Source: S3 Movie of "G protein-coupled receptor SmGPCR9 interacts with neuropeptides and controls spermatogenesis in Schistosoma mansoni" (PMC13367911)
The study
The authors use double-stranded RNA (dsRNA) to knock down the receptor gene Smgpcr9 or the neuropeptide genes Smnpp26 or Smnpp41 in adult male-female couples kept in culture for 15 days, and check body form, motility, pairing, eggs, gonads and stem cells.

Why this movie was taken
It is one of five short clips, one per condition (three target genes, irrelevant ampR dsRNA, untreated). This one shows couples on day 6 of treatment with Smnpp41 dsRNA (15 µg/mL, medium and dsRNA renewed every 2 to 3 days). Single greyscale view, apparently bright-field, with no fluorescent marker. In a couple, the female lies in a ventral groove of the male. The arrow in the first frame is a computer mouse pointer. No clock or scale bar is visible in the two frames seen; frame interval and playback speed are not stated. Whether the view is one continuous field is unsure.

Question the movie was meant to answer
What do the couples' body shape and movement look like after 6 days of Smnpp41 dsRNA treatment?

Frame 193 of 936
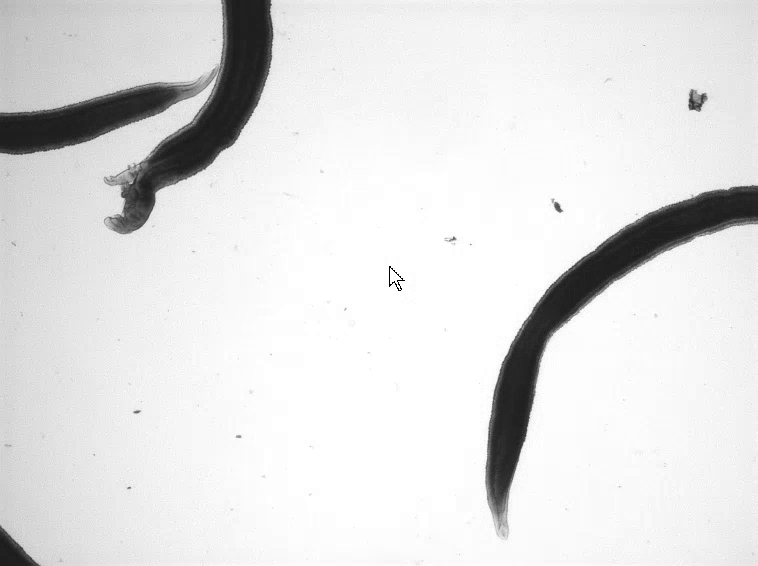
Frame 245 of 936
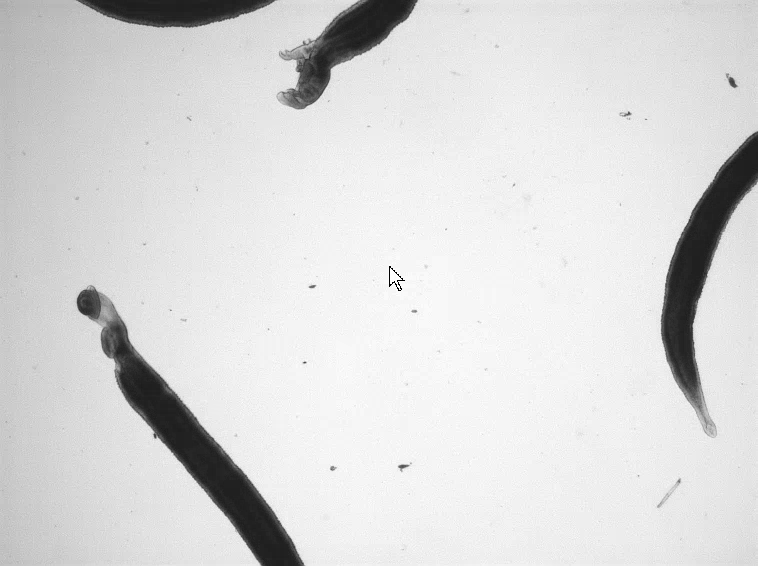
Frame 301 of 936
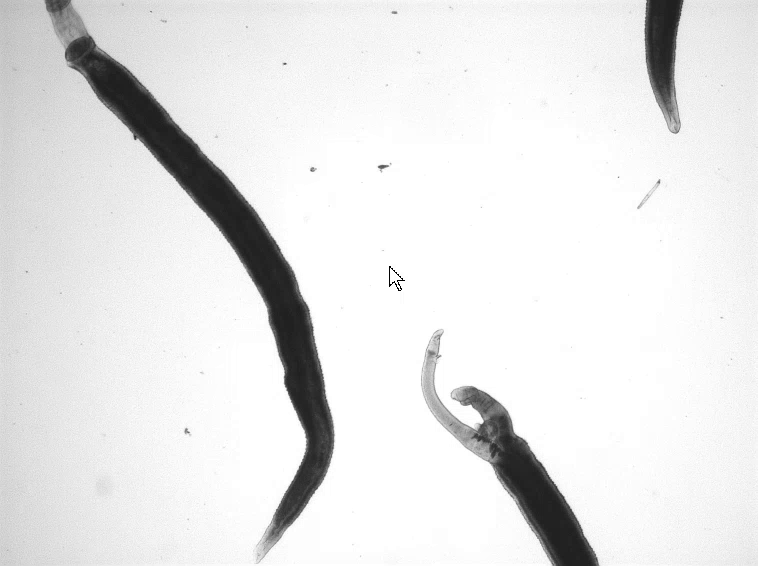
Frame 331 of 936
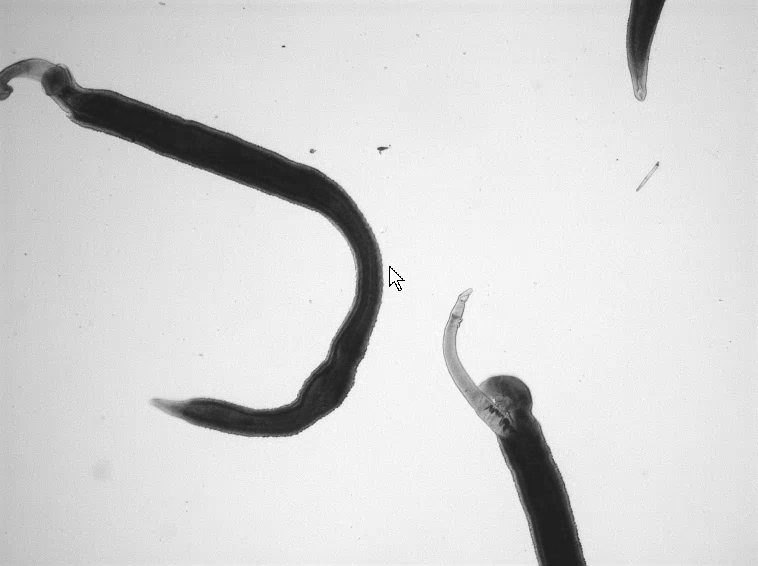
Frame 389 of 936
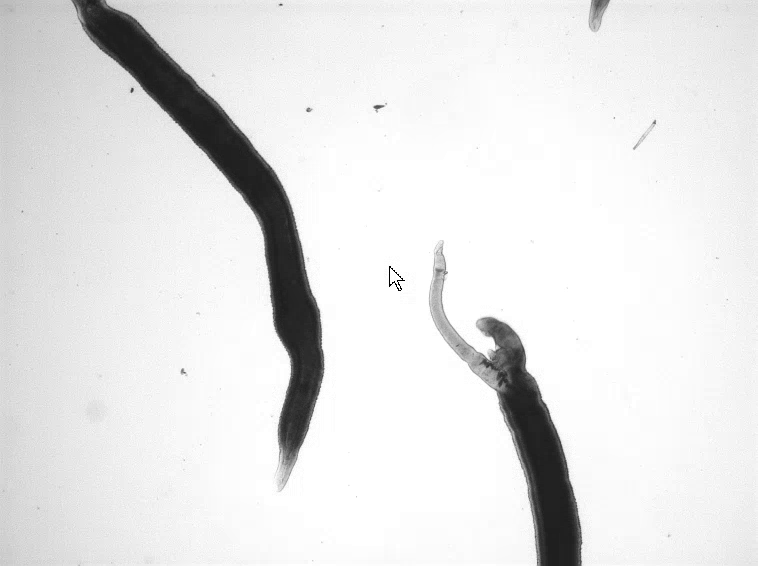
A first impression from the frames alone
No male head is seen anchored to the dish; heads curl, rear or hook freely. Seen: oral ends appear hooked, domed, cup-like or reared out of focus. None is seen to spread and stay fixed relative to debris while the neck stretches. Bends produce posture change with little net travel. Established: schistosomes normally move and hold position with their suckers, and dish attachment is a standard viability readout. Inference: attachment may be impaired while body-wall movement persists, a selective loss rather than general paralysis. Worms lying on their sides, a recent medium change or dish handling could look the same.

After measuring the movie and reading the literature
Treated fluke heads not seen gripping dish
In the single clip of blood-fluke couples with the neuropeptide gene Smnpp41 silenced, none of five males is seen with a sucker flattened on the dish, but one cups its own tail in its mouth sucker and the control clips show clear attachment in only two worms, so a sucker defect is not shown.

The test this claim needs, blind attachment counts over many treated and control dishes, cannot be run here: there is one clip per condition. What follows describes five couples, not a treatment effect.

Adult male schistosomes hold a dish with an oral sucker at the tip and a ventral sucker behind it. In the Smnpp41 clip no sucker is seen flattened on the floor in 5 of 5 couples. In 3 of 5 the ventral sucker is plainly in profile, its edge free in the medium; one couple, D, was seen only at low magnification. The view can show attachment: one untreated worm spreads its oral sucker into a pale disc that keeps its place beside debris while its neck lengthens and shortens, and one of two ampR worms holds a flared sucker for a while, then lets go.

Several results count against a stronger claim. Stillness does not separate the groups: the ventral regions of two Smnpp41 couples have a median spread of 1.4 and 0.0 px, the same as the two ampR worms. Raised, blurred heads also occur in the untreated clip. Neither Smgpcr9 worm shows a clear disc, although their motility score is near normal at day 6. And one Smnpp41 worm takes its own tail tip into its oral sucker at frames 811-871, keeps it while both move, and parts from it at about 875. I infer grip, not proven suction; it speaks against an oral sucker that cannot close. Nor is movement spared, since the paper scores Smnpp41 motility at about 2 against 3 in controls.

The account I favour is that bent, sluggish couples lie on their sides, so suckers do not meet the floor. That cause is inferred. The gently curved couple D and the straight Smgpcr9 worms, which also lack discs, do not fit it neatly, and chance of filming is a serious rival.

The paper reports curling, bending and reduced motility. Its Methods list dish attachment as monitored, but I found no attachment result in the passages searched, Fig 5 or S11 Fig; the other figures were not opened. The nearest result I read is kinase inhibition in adult worms, which produced coiling and sucker detachment against 5-7% in controls between 24 and 96 h. ampR dsRNA is stated not to affect attachment. Only the gene would be new, and its role is untested. The authors' own attachment scores, sorted by whether worms lay on their sides, would settle it.

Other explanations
1. Sampling, handling or choice of worms: about 30%. For: one clip per condition; S1, with near-normal day-6 motility, shows no disc either; raised heads also occur in untreated S5. Against: two control worms attach within short clips.
2. Selective loss of dish attachment with body movement spared (first reader): about 15%. For: 0 of 5 attach while A, B and E bend and sweep. Against: motility score is itself lowered; oral cup holds the tail in 1 worm; C and D are fairly still.
3. Attached but not visible: about 5%. For: C and D ventral regions stay within 0-1.4 px, like ampR; D was not inspected close up. Against: C's sucker is in profile with a free edge; D hardly moves at all.

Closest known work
PMC4055629 (opened): PKC/ERK inhibitors in adult S. mansoni; scored male ventral sucker detachment, coiling and tip speed. Controls stayed attached for 24 h and 5-7% detached from 24 to 96 h; GF109203X gave detachment with persistent coiling. Same: bent or coiled adults that do not hold the dish. Differs: drugs, counted, fast. What would be left as new is only the gene, Smnpp41, and that is untested.
PMC10276032 (opened): ampR, neoR, gfp dsRNA had no effect on attachment (data not shown) or motility.
PMC10783048 (opened): Smnpp26/Smgpcr20 RNAi, no motility effect; no attachment passage found; Smnpp41 RNAi not among the experiments read.
PMC3542114, PMC3894222 (openings only): PKA and serotonin receptor in worm movement.

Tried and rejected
Head stillness as the attachment readout: rejected, because C and D are as still as ampR heads. First registration run gave no output; the next failed on S1, which has almost no debris, then timed out, so S1 shifts were discarded; S2, S4, S5 redone. S5 tracks in a check include stage pan, so only the debris-relative view is used. One debris and one tail track in the main clip were poor (minQ 0.40, 0.27) and are not used. Frame differences were not compared, because of pans and flicker. Four searches found no Smnpp41 attachment result. Not run: blind scoring over many dishes, flow detachment test, view of D close up.

